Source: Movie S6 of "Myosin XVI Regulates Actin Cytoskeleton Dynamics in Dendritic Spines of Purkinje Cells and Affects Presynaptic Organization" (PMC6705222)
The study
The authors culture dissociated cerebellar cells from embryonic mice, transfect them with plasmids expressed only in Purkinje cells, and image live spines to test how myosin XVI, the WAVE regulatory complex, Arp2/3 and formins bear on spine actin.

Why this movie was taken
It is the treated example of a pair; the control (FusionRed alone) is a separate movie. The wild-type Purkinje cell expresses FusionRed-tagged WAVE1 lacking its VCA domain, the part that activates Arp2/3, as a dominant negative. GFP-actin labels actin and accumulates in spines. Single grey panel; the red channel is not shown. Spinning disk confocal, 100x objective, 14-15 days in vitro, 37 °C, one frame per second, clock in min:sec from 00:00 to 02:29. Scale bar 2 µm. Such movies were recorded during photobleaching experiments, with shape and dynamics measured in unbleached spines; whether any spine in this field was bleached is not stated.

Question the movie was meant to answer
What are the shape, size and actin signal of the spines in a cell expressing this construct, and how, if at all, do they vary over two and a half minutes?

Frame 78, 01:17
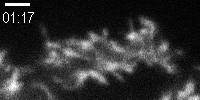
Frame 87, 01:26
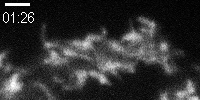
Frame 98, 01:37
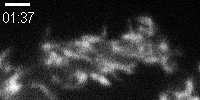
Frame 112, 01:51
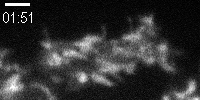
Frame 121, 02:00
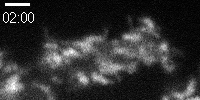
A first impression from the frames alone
A thin actin spike switches between two preferred angles and returns nearly to its earlier one. Seen: the spike swings away from the head near 01:17-01:19, toward it at 02:15-02:16, and back out at 02:25-02:26. The tip moves about 0.5-0.7 µm in one to three seconds while neighbouring spines stay still, and between swings it mostly holds its angle. Established: an actin tip would need very fast polymerisation to cover this distance in about a second, so pivoting fits better than regrowth. Inference: two resting angles with abrupt jumps suggest a stiff bundle that sticks to the neighbouring head and releases, or a hinged base driven by a motor or by shape changes of the base. The base itself reshapes between flips, so it could be the actuator.

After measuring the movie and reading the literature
Thin actin spike swings abruptly between leaning positions
One hair-like actin spike beside a spine head in one cultured nerve cell swung sideways five times in two and a half minutes, by about 0.3 to 0.7 micrometres in one to four seconds each, and once came back almost exactly to its earlier lean, but it did not keep to just two angles.

What cannot be claimed comes first. This is one spike in one cell. No z-stack, membrane marker or second treated cell exists here, the single control cell could not be scored, and the cause of the motion was not tested.

A thin actin-filled spike stands on a bright spine base beside a hooked head in a Purkinje cell expressing WAVE1 without its VCA domain. Its kymograph is a narrow trace that stays roughly flat, jumps and settles again. Frame-by-frame tracking finds five swings, near frames 52, 78, 122, 136 and 147, of 0.28 to 0.72 µm; the quickest covers 0.52 µm in one second. All three swings named by the first reader are among them, two at the stated size. Wobble between swings is 0.02 to 0.07 µm, and a still synthetic spike under the same noise never steps more than 0.08 µm. The whole field does not jump then; it does at frames 5-6, where Methods place the photobleaching pause.

Is it one process or two trading places in focus? My first test was unfair and was replaced. In the fair one, a single moving peak beats two fixed peaks in three of five swings (78, 136, 147), and the test recognises synthetic exchanges of the same size in 44 to 60 of 60 trials. The two smaller or dimmer swings cannot be decided. Pivoting or bending is well supported for the three. Brightness shifts along the spike show that depth or length also changed in the last return.

'Two preferred angles' is not supported. Position has two peaks, but the far side was visited only twice, and angles of -23, 0, -13, -22, +21 and -23 degrees do not favour two states over one. One return is almost exact in angle; the other is not.

The base is not favoured as the actuator: it is still during the largest jump and does not move in step with the spike, although it changes slowly and its level correlates moderately. Contact and release would fit the holds, but no contact is resolved; twist, motors or an unlabelled neighbour remain open.

The paper's Figure 6H shows this field 30 s apart and its plots and Table 1 cover spine shape and fluctuation, not spikes. Nearest known is PMC9068697, where neuronal filopodia search by bending at a flexible transition; sweeping by twist and abrupt angle changes of bundles are also known. What remains new is the place and the one-second record of holds and jumps. Fast z-stacks with a membrane marker, in several cells per condition, would come next.

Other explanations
1. Two processes exchanging in focus: about 5% for flips 136 and 147, 10% for 78, open for 52 and 122. Brightness changes at the last return fit some depth movement. No z data.
2. Retraction and regrowth at a new angle: about 5%. Against: 0.5 µm in one second with conserved signal and no gap.
3. Base reshaping as actuator (first reader): about 15%. For: base-blob change peaks near frames 79 and 142; level correlations 0.40 (edge) and -0.47 (height). Against: step correlations 0.01, 0.01, -0.18; 3 s differences 0.12, 0.02, -0.24; base still at the largest jump.
4. Motor- or twist-driven sweep seen in projection: about 25%. For: known in filopodia. Against steady rotation: long holds with short transits; intermittent release stays possible.
5. Push by an unlabelled neighbour: about 15%, untestable here.
6. Thermal wobble in a single well: about 5%; swings are many times the plateau SD.
7. Drift, dropped frames, stage jump: under 2%.
Rivals 3-5 are causes of pivoting and compete with contact release (about 40%); rivals 1, 2, 6 and 7 compete with pivoting itself.

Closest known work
Nearest: PMC9068697 (opened passages). Rat hippocampal neurons; 'searching' filopodia move their distal tip laterally by bending at the transition between cofilin-rich base and fascin-rich tip, filmed every 3 s for 2 min; kinks and lateral movement of a rigid protrusion are described. Same: neuronal actin process swinging about a proximal flexible point, same timescale. Left as new: a spine-associated process in a Purkinje cell, with holds and 1-4 s transits measured at 1 s.
PMC8960877 (opened passages): filopodia sweep and rotate through actin twist, mean 0.4 deg/s, faster cases cited; myosin V and X knockdown slows it. Differs: rotation in other cell types.
PMC7296148 (opened passages): bundles drift, collide, fuse; some buckle, break and move on at a changed angle. Differs: driven by lamellipodial retrograde flow.
PMC3788765 (search abstract only): transient dendritic filopodium-filopodium contacts. PMC3656002 (search abstract only): filopodia-like spine head protrusions.

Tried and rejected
First cross-fade test rejected as unfair: 2 parameters against 5, and it also 'failed' in frames before a flip (134: 1117 v 129); replaced by a check. Two-angle mixture: no gain; four-component fit is a grid artefact. Thin-process counters gave 3.9 (S5) v 4.1 (S6), then 1.3 (S5) v 0.8 and 0.4 (two S6 regions), so discarded. Step-level link to base or head: none found. Left-spike steps at frames 128-138 not relied on (tracker hops on a dim spike). A check failed, rerun as a check.

